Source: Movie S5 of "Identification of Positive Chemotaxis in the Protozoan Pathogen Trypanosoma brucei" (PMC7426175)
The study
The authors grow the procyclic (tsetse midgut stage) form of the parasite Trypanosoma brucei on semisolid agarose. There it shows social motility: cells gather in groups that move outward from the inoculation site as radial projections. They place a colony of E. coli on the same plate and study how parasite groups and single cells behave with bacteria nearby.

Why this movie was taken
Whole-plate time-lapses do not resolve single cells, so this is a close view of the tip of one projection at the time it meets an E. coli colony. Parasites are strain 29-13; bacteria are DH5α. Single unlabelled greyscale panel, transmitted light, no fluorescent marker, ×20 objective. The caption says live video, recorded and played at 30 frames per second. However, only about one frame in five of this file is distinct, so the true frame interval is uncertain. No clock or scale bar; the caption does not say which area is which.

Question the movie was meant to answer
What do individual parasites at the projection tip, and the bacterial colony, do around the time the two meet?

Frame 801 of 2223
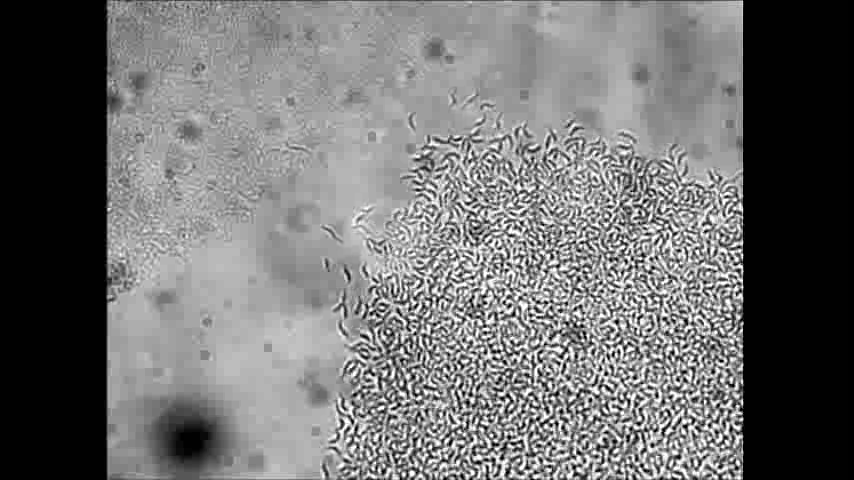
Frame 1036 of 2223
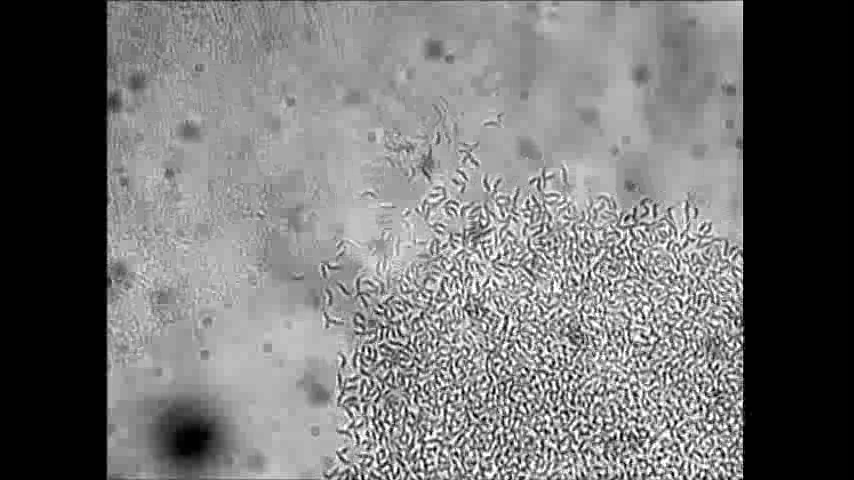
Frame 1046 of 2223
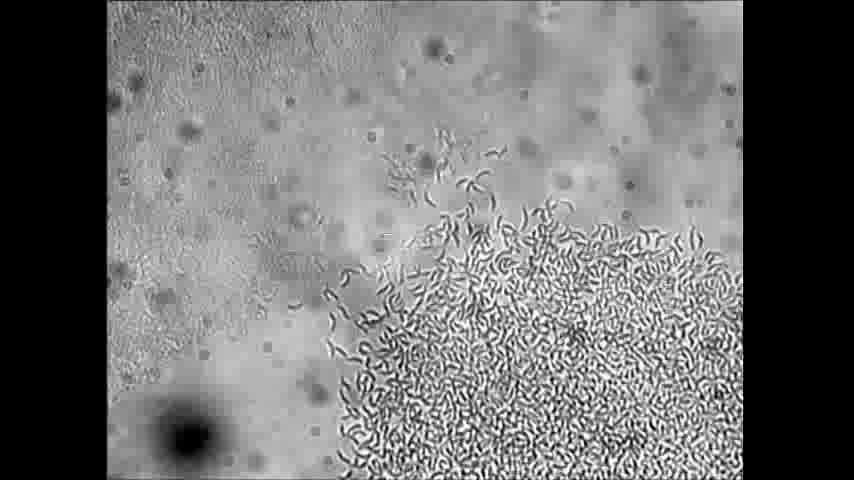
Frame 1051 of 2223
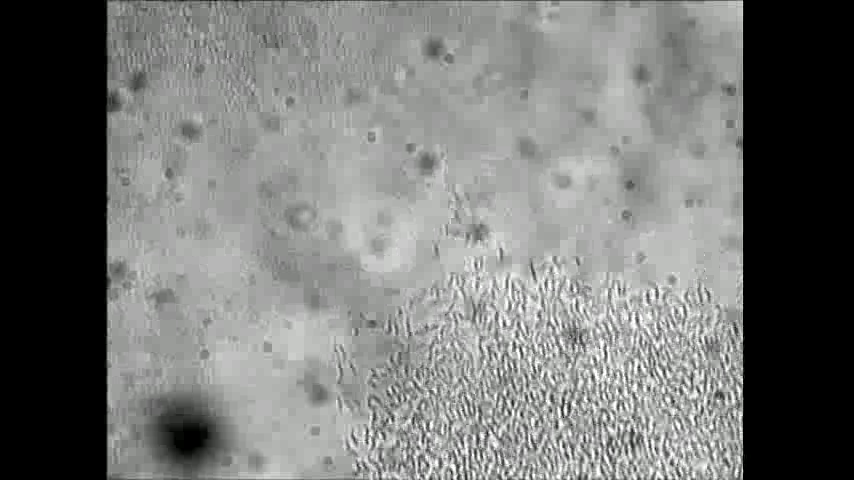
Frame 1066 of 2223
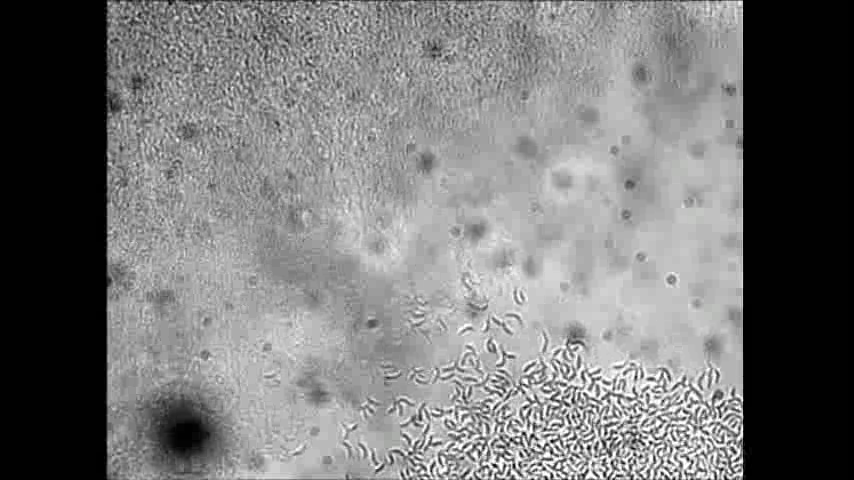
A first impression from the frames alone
The packed group breaks up into individually swimming parasites only on the side facing the bacteria, before the main crowd makes contact. Seen: a few cells beyond the shoulder become a dozen or more, at varied angles and spacing, while the far margin stays packed with a sharp edge. Established: social motility normally keeps procyclic cells together at a sharp advancing border. Inference: something near the bacteria switches cells locally from collective to individual movement. The change takes tens of seconds if playback is real time. That is too fast for growth or a new expression programme, and fits flagellar sensing or a sudden change in surface wetness. A diffusible attractant, a pH step or a merging fluid film could each cause it.

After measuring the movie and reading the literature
Parasites leave the crowd on the bacterial side
In one filmed group, single parasites left the packed edge mainly where it lay close to the bacteria and then spread out inside the bacterial layer, a sequence the source paper already describes without counting it.

Procyclic trypanosomes on agarose move as a dense sheet with a sharp edge. This movie watches one tip approach an E. coli colony. The first reader saw the sheet loosen only on the bacterial side, before contact.

The needed control, a close movie of a bacteria-free tip, does not exist here, and wetness cannot be seen. So the cause is untested, and the counts come from a single projection.

Within that limit, the side bias is seen. Maps of flicker separate the crowd, a bacterial layer with a straight edge, and a still gap between them. While the stage is still, the bacterial edge hardly moves and the crowd closes on it from about 100 to 48 pixels, roughly two cell lengths. Moving-cell signal in the gap exceeds the far margin in 24 of 24 successive windows, ten-fold or more on average. Of tracked cells, 6 of 15 went far on the bacterial side against 1 of 17 on the other (p=0.03). Before frame 780 it is 3 of 11 against 0 of 13, which is not significant. A larger first count was withdrawn because it included tracks from inside the bacterial layer.

Several parts of the reading fail. Lone cells crossed the gap well before 801. The crowd mostly stays packed before contact, and the great scatter comes after it, inside the bacterial layer. More cells are visible after 880, but false signal from the bacteria rises then too, so the size of the increase is unsure. From about 985 to 1230 the operator moves the stage: cells shift together while dust in the optics stays put. The apparent retreat is that move. At the stated rate the whole interval lasts 14 seconds, and the true clock is uncertain.

Movie S6, at lower power, shows by eye the same order: a few cells leave the facing tip, then a fan spreads inside the colony.

The simplest account joins known behaviours. Edge cells of any group scout outward and return, and contact with neighbours biases them. The bacteria release a diffusible attractant. Cells reaching the bacterial layer swim apart in it. A wet film, or the shape of the edge, remains possible. A switch from collective to individual movement is not shown.

The source paper already says, of these same movies, that individual parasites move directly into the colony in the moments before impact and spread out after contact. None of its figures counts exits. What is left is a small count from one projection. A useful test would be exit rate per length of margin beside live colonies, filter-separated colonies and a plain liquid drop.

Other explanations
1. Fluid film: liquid around the colony wets the agarose and frees cells from the confining edge. For: scatter is greatest inside the bacterial layer and leading cells sit at its edge from about 780. Against: some cells cross the visibly quiet gap earlier. Wetness cannot be measured. About 40% as a contributor, especially after contact (it can act together with the best explanation). The paper's filter-paper control tests attraction at a distance, not local spreading.
2. A true switch from collective to individual movement before contact (first reader). For: more lone cells after 880 with the crowd still 48 px away. Against: cells left earlier, the crowd stays packed, and the size of the rise is confounded by bacterial-zone noise. The paper's tracking within tips, a different quantity, finds more constrained movement under attraction. About 8%.
3. Edge geometry: a notched or advancing edge sheds more cells anywhere. For: no bacteria-free close-up; strict counts are small. Against: 2010 work reports that lateral edges also let cells in and out freely; the far top margin also advances at 505-700 yet 0 of 7 strict far tracks went far. About 20%.
4. Stage movement, focus or compression. Explains the 'retreat' and contaminates 985-1230, not the still-stage data at 505-965. About 3% as the whole account.

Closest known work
PMC7426175 (source, opened): nearest. Same movie and same statement. What is left is only a margin-by-margin count from one projection.
PMC2813273 (opened in passages): 2010 social motility; peripheral 'scouts' move out and back singly, and contact with a neighbouring group biases them before the group follows. Same: single cells bridge a gap first. Differs: neighbours are trypanosomes.
PMC7987620 (opened in passages): at a bacteria-free tip, tracked cells stop at the border and return inside. A literature control for normal retention, in another set-up.
PMC8807625 (opened in passages): trypanosomes are attracted to alkali through cAMP signalling; it cites bacterial colonies as attractants. Passages read do not describe local exit beside bacteria.
PMC9481589 (not opened; abstract): flagellar-tip cAMP control of social motility.

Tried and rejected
Whole-field blob counts: bacterial flicker gave false cells and the bacterial mask leaked on to the crowd's halo; not used. First track count, 20 of 30 versus 2 of 15, p=0.001: included tracks starting inside the bacterial layer and at least one that ran along the rim; replaced by 6 of 15 versus 1 of 17. Claim that signal doubles after 880: weakened, since false signal in the bacterial zone rises from 0.44% to 3.20%. Sector measures at 1105-1130: corner noise 19-49%. Post-contact tracks: bacteria then border most of the margin. S6 lateral profile: missed the margin. Speed as a clock: the crowd edge moves about 36 px in frames 700-940 on one axis; at roughly 1 micrometre per pixel (inferred from cell length) that is about 4.5 micrometres per second, above the paper's fastest projection, 0.59 cm/h or 1.6 micrometres per second. Playback may be faster than real time, or the shoulder bulges locally; not settled.

